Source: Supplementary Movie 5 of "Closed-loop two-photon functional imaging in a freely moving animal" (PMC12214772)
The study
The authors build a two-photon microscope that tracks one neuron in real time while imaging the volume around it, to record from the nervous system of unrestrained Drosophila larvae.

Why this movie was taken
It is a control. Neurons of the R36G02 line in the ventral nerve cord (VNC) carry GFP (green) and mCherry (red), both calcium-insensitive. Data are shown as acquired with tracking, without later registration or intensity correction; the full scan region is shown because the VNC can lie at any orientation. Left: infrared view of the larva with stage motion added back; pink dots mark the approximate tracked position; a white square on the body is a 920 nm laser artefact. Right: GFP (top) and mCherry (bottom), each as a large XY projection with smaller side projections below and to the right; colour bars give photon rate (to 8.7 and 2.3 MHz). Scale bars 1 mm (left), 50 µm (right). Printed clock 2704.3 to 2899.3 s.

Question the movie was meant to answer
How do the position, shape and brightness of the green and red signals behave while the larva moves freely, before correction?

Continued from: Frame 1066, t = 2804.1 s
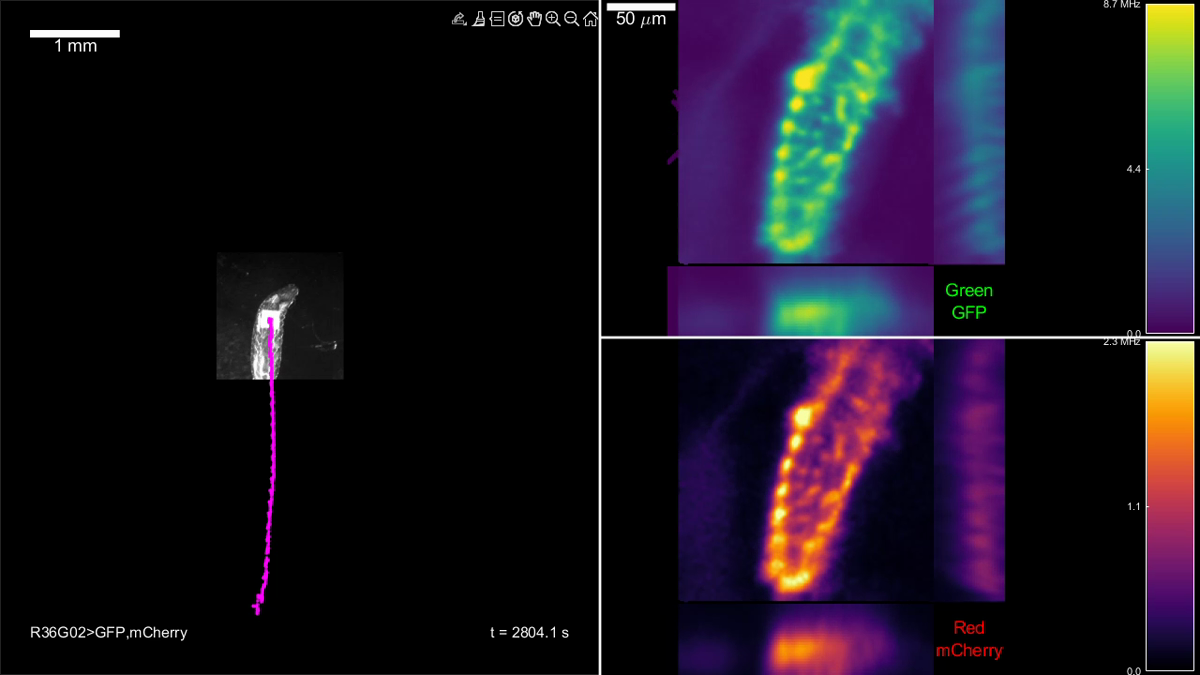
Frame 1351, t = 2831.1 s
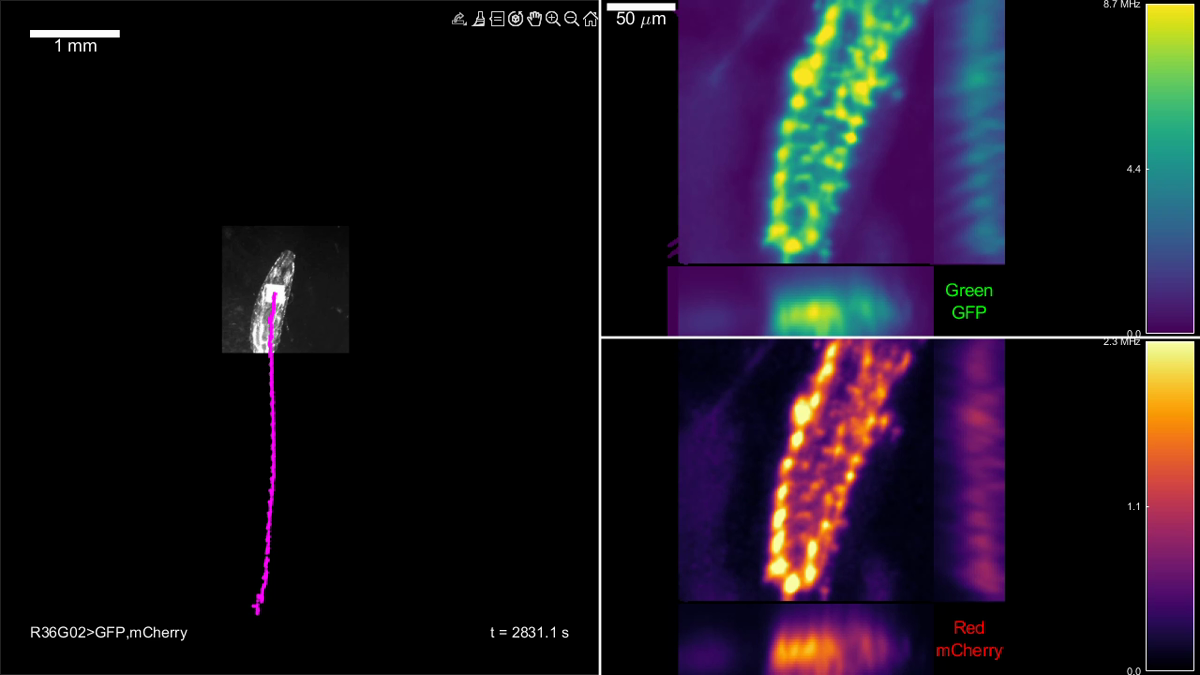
The larva ends its head sweep and resumes slow forward crawling on a slightly turned heading, while its cord recovers from the bend but keeps leaning with the body. The head has largely straightened by about 2806-2808 s. The tracked neuron then gains about 0.3 mm over the interval, finishing one step by 2805.2 s and taking three more from 2811.2, 2819.1 and 2828.1 s. Strides are now 7.5-9 s apart and the last gains only about 0.03 mm within a second. A second, smaller head bend at about 2827.7-2828.1 s comes just before that last step and hardly changes the cord's lean.

By 2808.6 s the blurred anterior cord has resolved into separate spots and the smooth arc at the posterior tip into distinct beads, so the sweep did not lastingly deform the tissue. Near 2810, 2818 and 2825.5 s, before each step, the tip swings sideways by about 13-16 µm and the weaker half streaks, then both recover. The excursions are thus at least as large as in faster crawling, although the larva advances less, which fits rocking tied to each stride rather than to speed.

GFP and mCherry dim and recover together, and bright beads return to high levels at 2831.1 s, so the dimming need not reflect bleaching. The end-on peaks also separate again, supporting blur and overlap as the reason they had merged.

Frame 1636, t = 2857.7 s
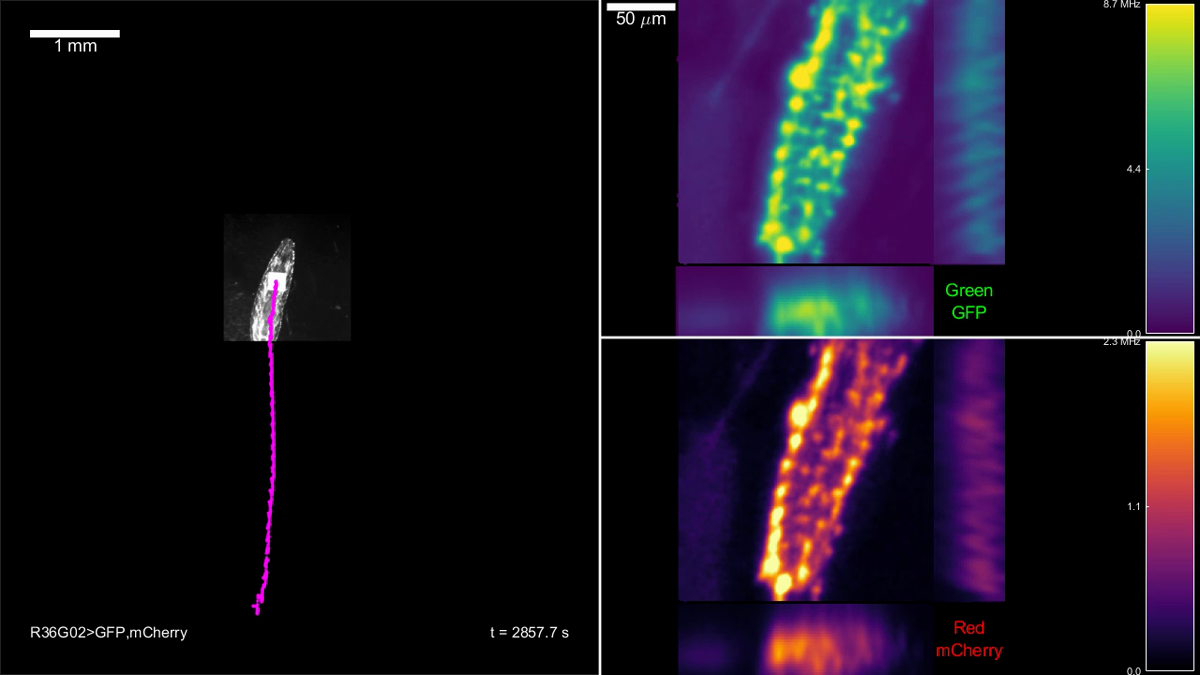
The larva crawls at its slowest, yet its cord still goes through one small, reversible cycle per stride. The tracked neuron advances only about 0.13 mm in 27 s, with two weak steps from 2840.5 and 2849.9 s and slow creeping between them. These are about 9 s apart, after a gap of about 12 s, so the stride rhythm has slowed roughly fourfold or more rather than stopped. At 2838.6-2839.7 and 2848.7 s, before each step, the anterior beads of the brighter row merge into a line, the posterior tip swings about 10-13 µm aside, and both proteins dim modestly. At 2848.7 s the weaker half also streaks slightly. The beads are distinct again at 2844.2 and 2853.2 s. For most of the interval the cord simply rests in its sharp state, so weak strides probably still rock it.

A faint patch of tissue beside the posterior tip, visible at 2831.1 s, is lost in the displaced states and returns weakly with recovery. This hints that neighbouring tissue, perhaps body wall or gut, slides past the cord in the same cycle.

By 2857.7 s the tip has shifted a few micrometres sideways, but the beads remain bright, so any bleaching is small.

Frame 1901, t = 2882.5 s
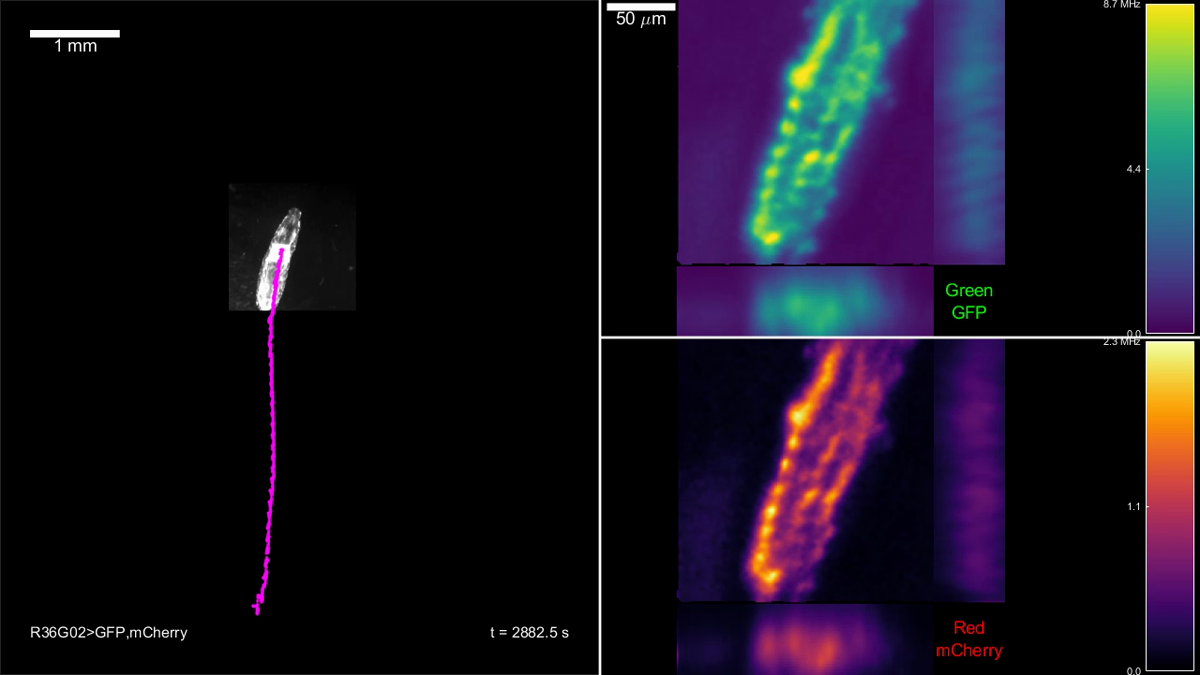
The larva sweeps its head aside and then speeds up its crawl. The head bends sharply at about 2860.5-2862 s and is nearly straight again by 2863 s; the cord leans about 5° further with it. The tracked neuron gains only about 0.05 mm up to 2870.1 s. Strides then follow from 2871.6, 2876.1 and 2879.9 s, their spacing shrinking from about 10 s to 3-4.5 s while the advance per stride grows from about 0.07 to 0.12 mm.

The cord goes through its displacement before each of these steps, near 2870.1-2870.9, 2875, 2878.8 and again at 2882.5 s. The posterior tip swings sideways by 15-20 µm, the largest excursions so far, and the weaker half streaks. Between them, near 2873, 2877.3 and 2881 s, the beads and cross-links return, so the rocking stays elastic.

Even in these recovered phases both proteins are a few per cent dimmer than at 2866.0 s, and the faint tissue beside the cord is slightly weaker. Most of the dimming seen at particular moments, such as 2874.2 and 2878.3 s, belongs to the start of the next displacement. The remaining small loss could be depth, scattering or a little bleaching; a return to full brightness would settle it.

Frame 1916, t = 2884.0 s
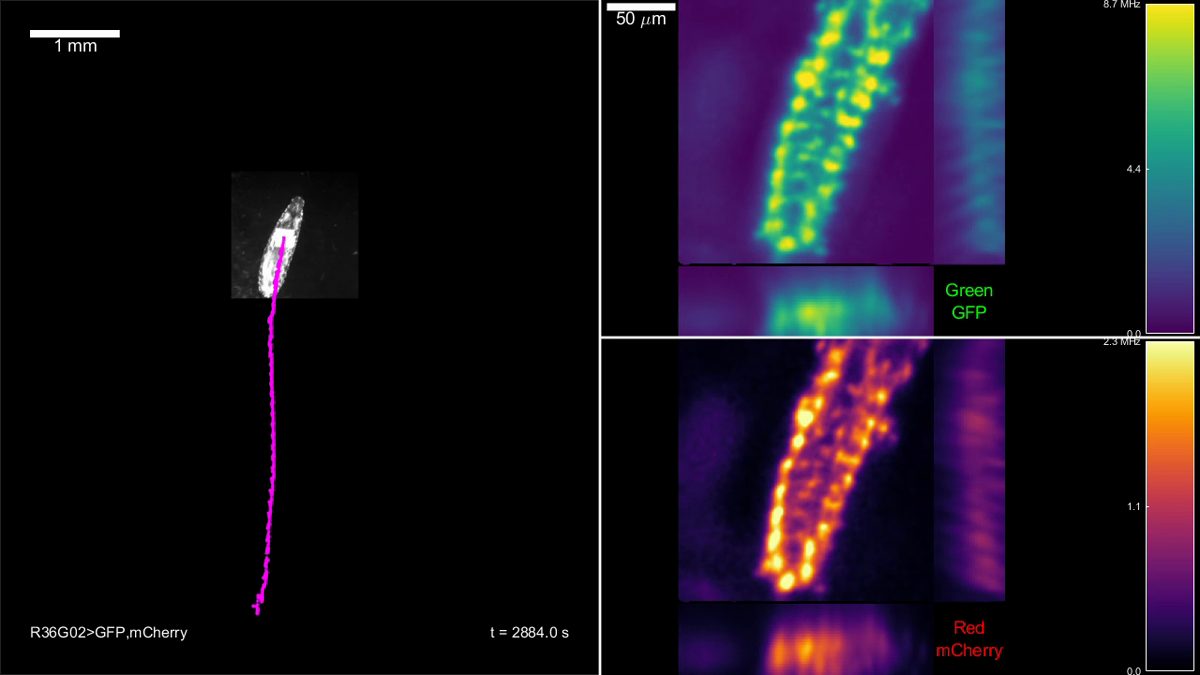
The larva makes a quick forward stride, and its cord springs back from the displaced state as the body moves. The tracked neuron hardly advances until about 2882.8 s, then gains roughly 0.13 mm by 2884.0 s. Over the same second the posterior tip swings back sideways by about 15 µm around the nearly stationary bright anterior spot, and the weaker half resolves progressively from streaks into beads and cross-links. The cord is thus most blurred as the step begins and sharpest as it ends, so blur reflects its local motion and position within the stride rather than the animal's speed. Probably a contraction wave displaces the cord, and elastic recoil returns it as the body moves forward.

GFP and mCherry brighten together, many beads reaching the top of the scale, and faint tissue beside the cord reappears. Brightness thus returns nearly to its earlier recovered level, favouring depth, tilt or scattering over bleaching for most of the dimming in the preceding strides. The weaker half gains most, yet stays dimmer end-on, so some tilt probably persists.

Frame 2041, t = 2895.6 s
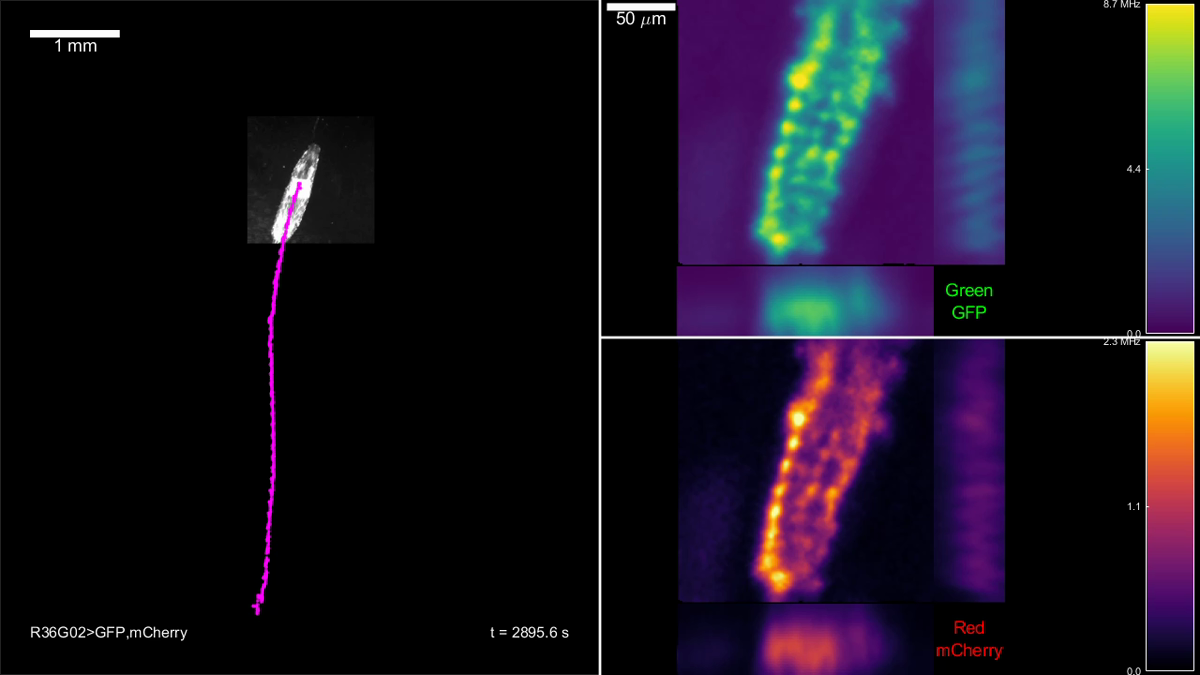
The larva speeds up again into quick, regular strides, and its cord goes through a full displacement and recovery with each one. The tracked neuron gains about 0.6 mm in 11.6 s in four steps of 0.14-0.16 mm, starting at 2885.9, 2888.5, 2891.2 and 2893.4 s. The stride period is back to about 2.2-2.7 s, and the holds between steps are part of each stride.

The cord loses its beads and its tip swings aside near 2885.5, 2888.5, 2891 and 2893.4 s, and it is sharp again about a second after each step begins. The next excursion is in progress at 2895.6 s. The sideways swing of the tip falls from about 18 µm in the first of these strides to 8-9 µm in the later ones. This fits elastic rocking under contraction, with later cycles blurring mainly the anterior cord and weaker half while the brighter row keeps posterior beads.

GFP and mCherry fall and recover together to near their earlier level, arguing against appreciable bleaching. They do not fall equally: in the weaker half mCherry drops by about 10% in each cycle and GFP by about half as much, so their ratio also ripples with the stride. Faint neighbouring tissue fades and returns in step, supporting a shared shift in depth or position.

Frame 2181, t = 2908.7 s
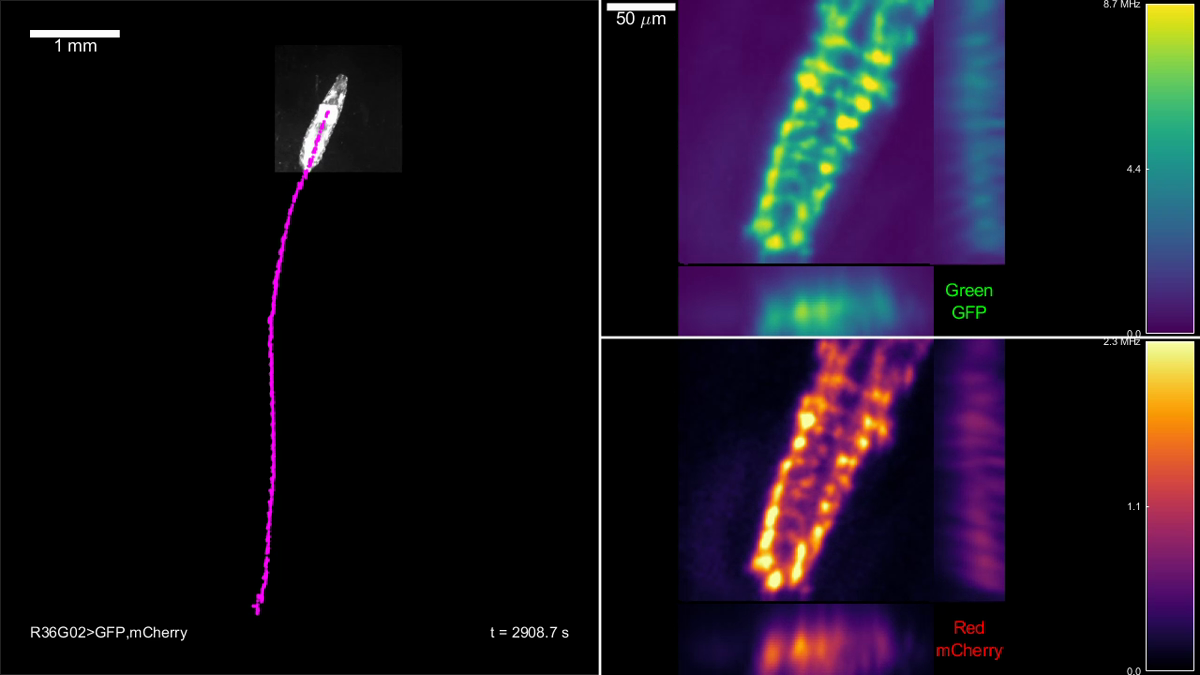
The larva crawls in its most regular strides yet, and the cord's long-standing left-right asymmetry partly relaxes. The tracked neuron advances about 0.85 mm in 13 s in six nearly equal steps of 0.12-0.14 mm, starting every 2.2-2.3 s from 2896.0 to 2907.3 s, while the body straightens along a gradually curving path. One peristaltic wave per step probably drives this.

The cord still dims and blurs once per stride, but its tip now swings only about 2-5 µm sideways. In successive sharp phases, from about 2900 s on, the weaker half gains relative to the stronger one. By 2908.7 s several of its anterior GFP spots reach the top of the scale, cross-links between the rows are sharp and the posterior tip resolves into paired spots. End-on, signal spreads more evenly across the cord, although one side still leads. Faint tissue beside the cord fades steadily over the same strides. The roll I called lasting therefore seems to be a posture that can ease, perhaps as the body straightens, rather than a fixed tilt.

The imbalance is larger in mCherry than in GFP throughout, but it eases in mCherry at least as much, so a fixed difference in protein content cannot explain the change. Neither protein shows appreciable bleaching.

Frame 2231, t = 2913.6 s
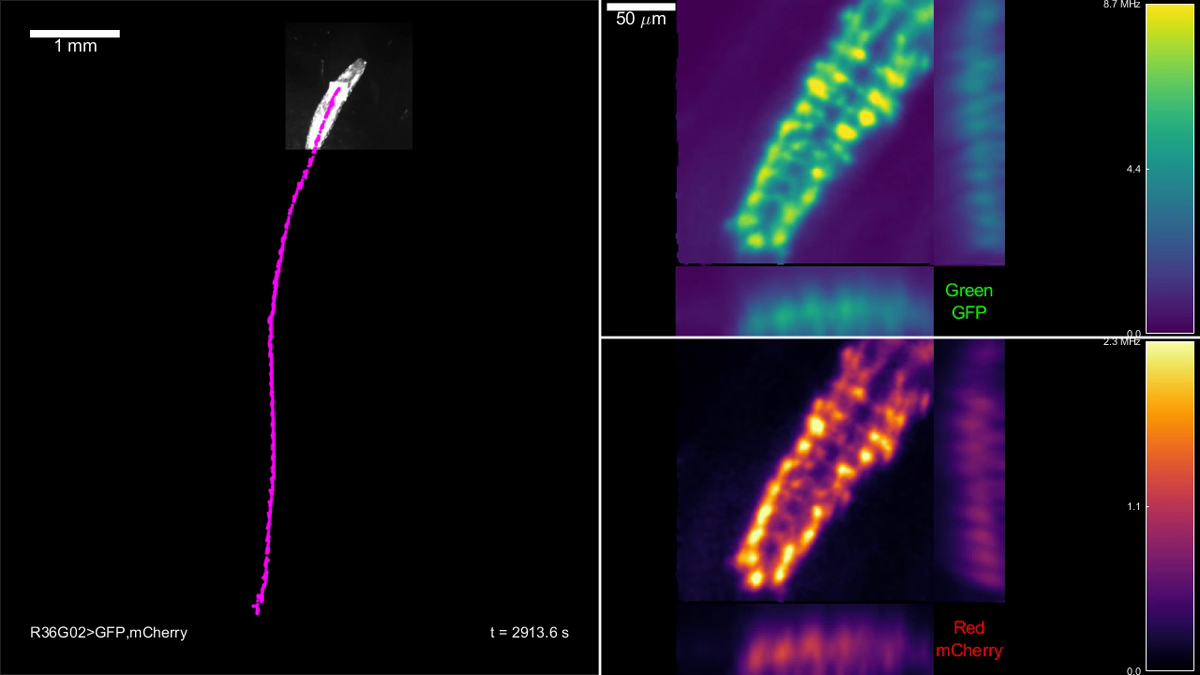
The larva advances in two short steps, then turns its front end aside, and the cord swings with it. The tracked neuron gains about 0.3 mm in 5 s, mostly at 2909.5-2911.0 s and 2912.8-2913.6 s, with a near stall between as the head bends slightly one way before swinging to the other.

The anterior cord begins to blur during this stall. By 2912.8 s the whole cord has dimmed and smeared, and its axis has begun to rotate roughly 8-10° overall: the anterior end follows the head while the posterior tip swings opposite, around nearly stationary spots in the weaker half. Beads and cross-links return by 2913.6 s with the new angle retained. So this is a reorientation, probably a pull from the body wall, on top of transient rocking or blur.

End-on, one dominant peak becomes a broad series of smaller ones. The oblique cord spreads its segments across that view, so this need not mean further untilting. GFP and mCherry again dim and recover together.

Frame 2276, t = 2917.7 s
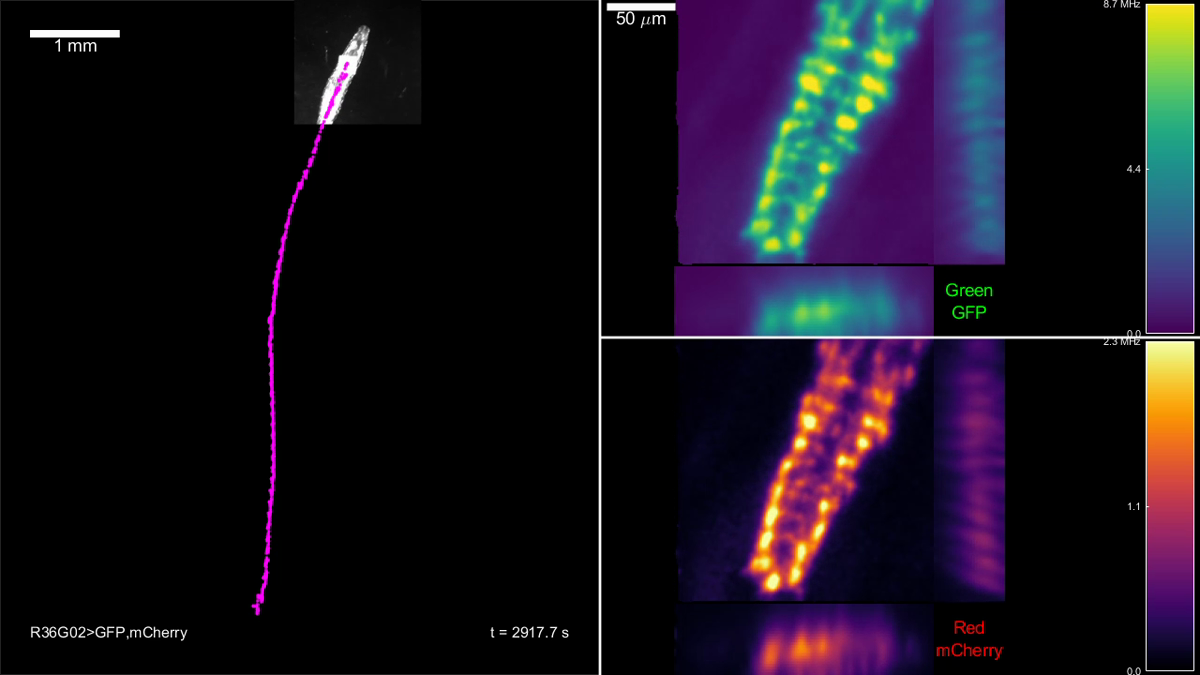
The larva takes two quick strides of about 0.13-0.17 mm each (2914.8-2915.5 and 2916.7-2917.4 s), with little net travel between them. The cord goes through one matching cycle per step: beads at the posterior tip run together and the anterior cord smears and dims before the step, then both sharpen as the body moves forward. Sharp states at 2913.6, 2915.5 and 2917.7 s give a rhythm of about 2 s, the same as the spacing of the steps, so the rocking remains locked to the stride even after the turn.

By 2917.7 s the body has straightened and the cord has turned back by roughly 7°, its tip swinging farther than its anterior spots. This fits the body wall carrying the cord both ways. End-on, the broad row of peaks narrows and brightens centrally as segments overlap again, supporting geometry as the cause. GFP and mCherry recover together.

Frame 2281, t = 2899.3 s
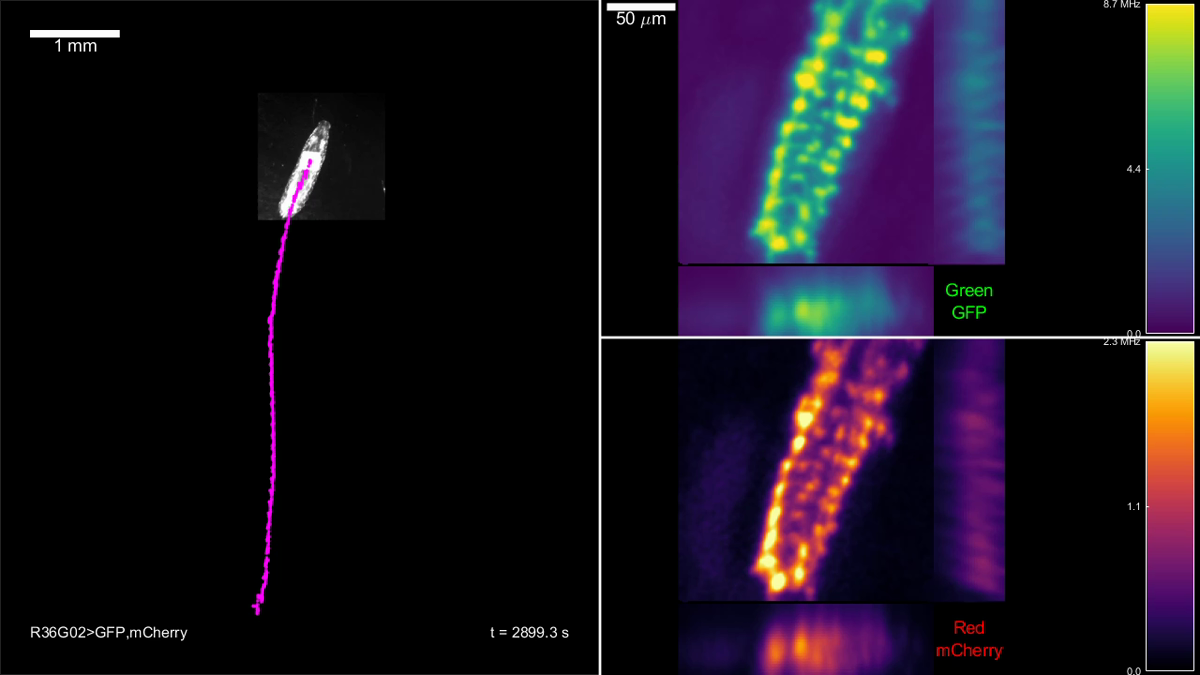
The larva has not crawled backward. The movie's last frame returns to an earlier moment of the steady crawl, when the track had not yet covered the last 1.2 mm or so, so the comparison should be read from 2899.3 s forward to 2917.7 s.

At 2899.3 s the cord is in its recovered state, with separate beads, visible cross-links and an axis close to the later one. Its left-right balance differs, though. One row is intense in both GFP and mCherry while the other is weaker, and the end-on signal is weighted toward the bright side. By 2917.7 s the weaker row has gained, the paired tip spots are more even, and the end-on profile is broader. Such redistribution at a similar axis angle supports a partly relaxed roll, probably posture-dependent, over bleaching.

Faint tissue beside the posterior cord, clearer at 2899.3 s, has nearly vanished by 2917.7 s, consistent with neighbouring tissue shifting relative to the cord.

